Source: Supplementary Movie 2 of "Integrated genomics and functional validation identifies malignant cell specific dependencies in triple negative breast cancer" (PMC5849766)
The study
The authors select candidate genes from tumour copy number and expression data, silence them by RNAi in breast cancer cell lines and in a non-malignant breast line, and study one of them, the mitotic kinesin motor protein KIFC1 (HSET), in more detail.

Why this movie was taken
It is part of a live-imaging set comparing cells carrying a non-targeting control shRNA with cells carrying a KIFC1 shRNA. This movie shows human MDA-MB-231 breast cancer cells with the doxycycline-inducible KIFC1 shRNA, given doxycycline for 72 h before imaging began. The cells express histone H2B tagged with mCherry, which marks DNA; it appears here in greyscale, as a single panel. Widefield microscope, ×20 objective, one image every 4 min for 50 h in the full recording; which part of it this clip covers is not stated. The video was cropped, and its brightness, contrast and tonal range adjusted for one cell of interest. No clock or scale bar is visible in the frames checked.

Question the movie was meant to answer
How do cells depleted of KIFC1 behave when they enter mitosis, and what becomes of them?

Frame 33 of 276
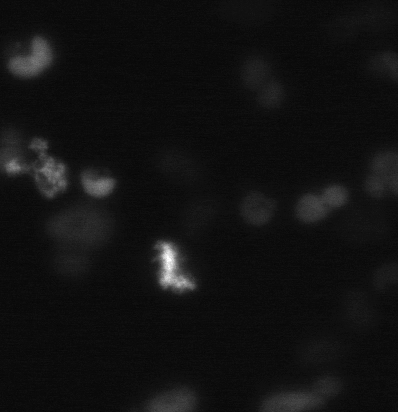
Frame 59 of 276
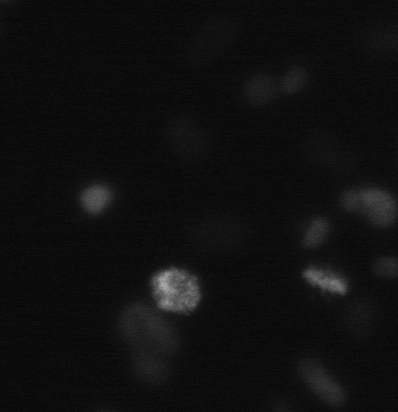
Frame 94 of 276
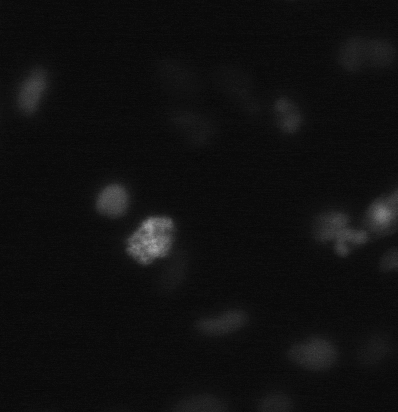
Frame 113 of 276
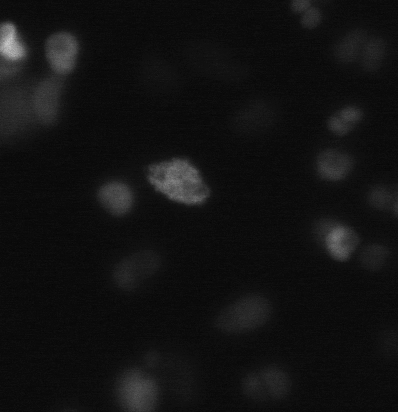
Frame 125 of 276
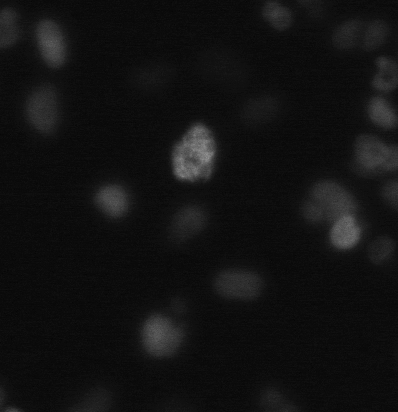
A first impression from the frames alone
Narrow edge-on bars appear only early; later figures are broad, suggesting the plate structure changes during arrest. Seen: narrow bars appear at frames 16, 32, 33 and 48, first nearly straight and later L-shaped. In the sampled frames from 56 to 260 the figure is a disc, oval, block, lobed mass or knobbed band, with no comparably thin bar; frame 134 shows only a diffuse cross-band. Inference: a rotating flat plate should return to an edge-on view at some point over about 14 h (at 4 min per frame). The spindle may therefore begin with nearly bipolar alignment and lose it later, through pole separation, pole fragmentation or cohesion fatigue. That differs from multipolarity fixed at mitotic entry. The cell staying face-on is the main alternative.

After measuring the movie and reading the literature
Flat chromosome plate lost early in long arrest
In the single long-arrested KIFC1-depleted cancer cell filmed, the chromosomes looked like a thin bar in three spells during the first three and a half hours of division and never again in the thirteen or so hours before it died, so their arrangement probably changed during the arrest, though what the poles did was not seen.

A dividing cell normally lines its chromosomes up in a flat plate between two poles; from the side it is a thin bar. The first reader saw such bars only early in a very long arrest of a KIFC1-depleted cell. Two limits come first: this is one cell, and poles were not imaged, so the cause is untested.

The observation holds. The chromatin's short-axis width is below 6 px in 26 of 51 frames from 3 to 53 and in 0 of 208 from 54 to 261. The bars come in three bouts, near frames 9-20, 30-33 and 44-53. The separation is threshold-dependent: at a low threshold the third bout overlaps the late range, because it is a bar with a sheet attached, and at high thresholds a few late frames approach the early values. Late focus or display does not explain it, since another cell's plate measures 3.2-3.8 px at frames 155-166, although the focal cell is defocused at 166-181.

The interpretation is only partly supported. The early figure is a bar plus hollow loop, then almost one bar at 15-16, an L by 33 and a bar with a cone at 45-47. These resemble tilted views of the three-armed figure in Movie 3, which itself measured below 6 px in 1 of 18 frames. Extra arms may therefore exist within two hours, possibly from entry (about 35%).

Could a flat plate have stayed face-on? A freely tumbling simulated plate is thinner than 6 px in 48% of views, but tumbling was not measured. The late figure keeps changing. I give the face-on reading 10-15%. The simulation also counts against a simple tripolar story: bent and Y figures looked thin even more often than flat ones, and the model did not reproduce the real Y. The late mass may be thicker, higher-order or scattered. Structural change is about 75% likely; near-bipolar first, then multi-armed, about 45%. Declustering, pole fragmentation and cohesion fatigue cannot be told apart.

The paper prints both ends: Fig. 5d shows the bar at 1 h and a broad mass at 17 h with a zigzag between, and the legend says the cell 'enters a multipolar configuration'. Plate breakdown followed by extra poles in long arrest is known (PMC3149067), as are declustering and pole fragmentation after KIFC1 loss in this line (PMC12121739). What is left is one more case of a known kind. Neither other movie includes a long arrest. Imaging centrosomes and tubulin from entry would decide.

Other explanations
(1) Multipolar from entry with unequal arms, so that one edge-on arm looks like a bar (about 35%; may coexist with later collapse). For: bar plus hollow loop at 7-12, L at 33, bar plus cone at 45-47 resemble the tilted Y of Movie 3. That Y itself fell below 6 px in 1 of 18 frames (5.79 at frame 26 of 13-30), so a thin reading is not specific to a flat plate. Against: frames 15-16 show almost all chromatin in one bar; the thin reading lasts 12 consecutive frames here; at threshold 0.25 the six Y frames measured were 10.1-11.0 px against a median of 5.9 at frames 9-19.

(2) Same flat plate, face-on for over 13 h (about 10-15%). For: spindle malorientation in long arrest is published (PMC3149067), and tumbling was not measured. Against: outline and texture keep changing, with figure-of-eight at 70, cross-band at 132-134, lobes at 182-212, elongated mass at 213-240.

(3) Defocus or display artefact (under 5% for the whole effect). For: sharpness falls to 0.071 in 166-181. Against: it is 0.095-0.117 in the other late intervals, and neighbours' plates are thin.

(4) Cohesion fatigue as the trigger, overlapping with the favoured reading (about 25%). For: breakdown after hours, then rotation and extra poles, is the published course. Against: the bend is visible about 2 h after condensation, single chromatids cannot be resolved, and full alignment was not clear (stray arc at frame 16).

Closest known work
Nearest, opened: PMC3149067. Prolonged metaphase arrest leads to chromosome scattering, spindle rotation and malorientation, with extra poles 60-344 min after scattering and partial cohesion loss. Same: an early plate breaks down and the cell persists in mitosis. Differs: other perturbations, tubulin and centriole markers, aligned bipolar plates at the start. Left as new: only that a similar-looking course occurs in one KIFC1-depleted MDA-MB-231 cell.

PMC12121739 (opened): HSET/KIFC1 knockdown in MDA-MB-231 gives multipolar spindles by declustering and, in two-centrosome cells, pericentriolar material fragmentation; in Myo10-knockout HeLa cells fragmentation falls between prometaphase and metaphase. Differs: fixed-cell scoring for HSET.

PMC7271317 (opened): live tracking shows wider inter-centrosomal distance with HSET inhibition from before nuclear envelope breakdown to 50 min after. Differs: short mitoses.

PMC6422193 (opened): Aurora A inhibition with extra centrosomes prolongs mitosis and gives multipolar or abortive division. Differs: target.

PMC4198083 (abstract only): CENP-W depletion fragments originally bipolar spindles. PMC2719800 (abstract only): the reverse, multipolar poles coalescing.

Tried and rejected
The first tracker gave false narrow values at frame 91 and unstable ones at 170-180; it was replaced by a texture-weighted tracker with position hints. A 0.6 threshold segments only bright sub-bands. Simulated bent, Y and tetrahedral plates are threshold-sensitive, came out thin more often than flat plates for bent and Y, and missed the real Y widths, so they are not used to infer pole number. A bar cut-off from the early maximum at the 0.25 threshold was rejected because frame 9 includes the loop and inflates it; with that cut-off (8.76 px) ten late frames would count as bars. Six literature searches did not show this sequence after KIFC1 depletion; that is too few to exclude it. Not run: pole imaging (impossible here) and any direct measure of three-dimensional rotation.

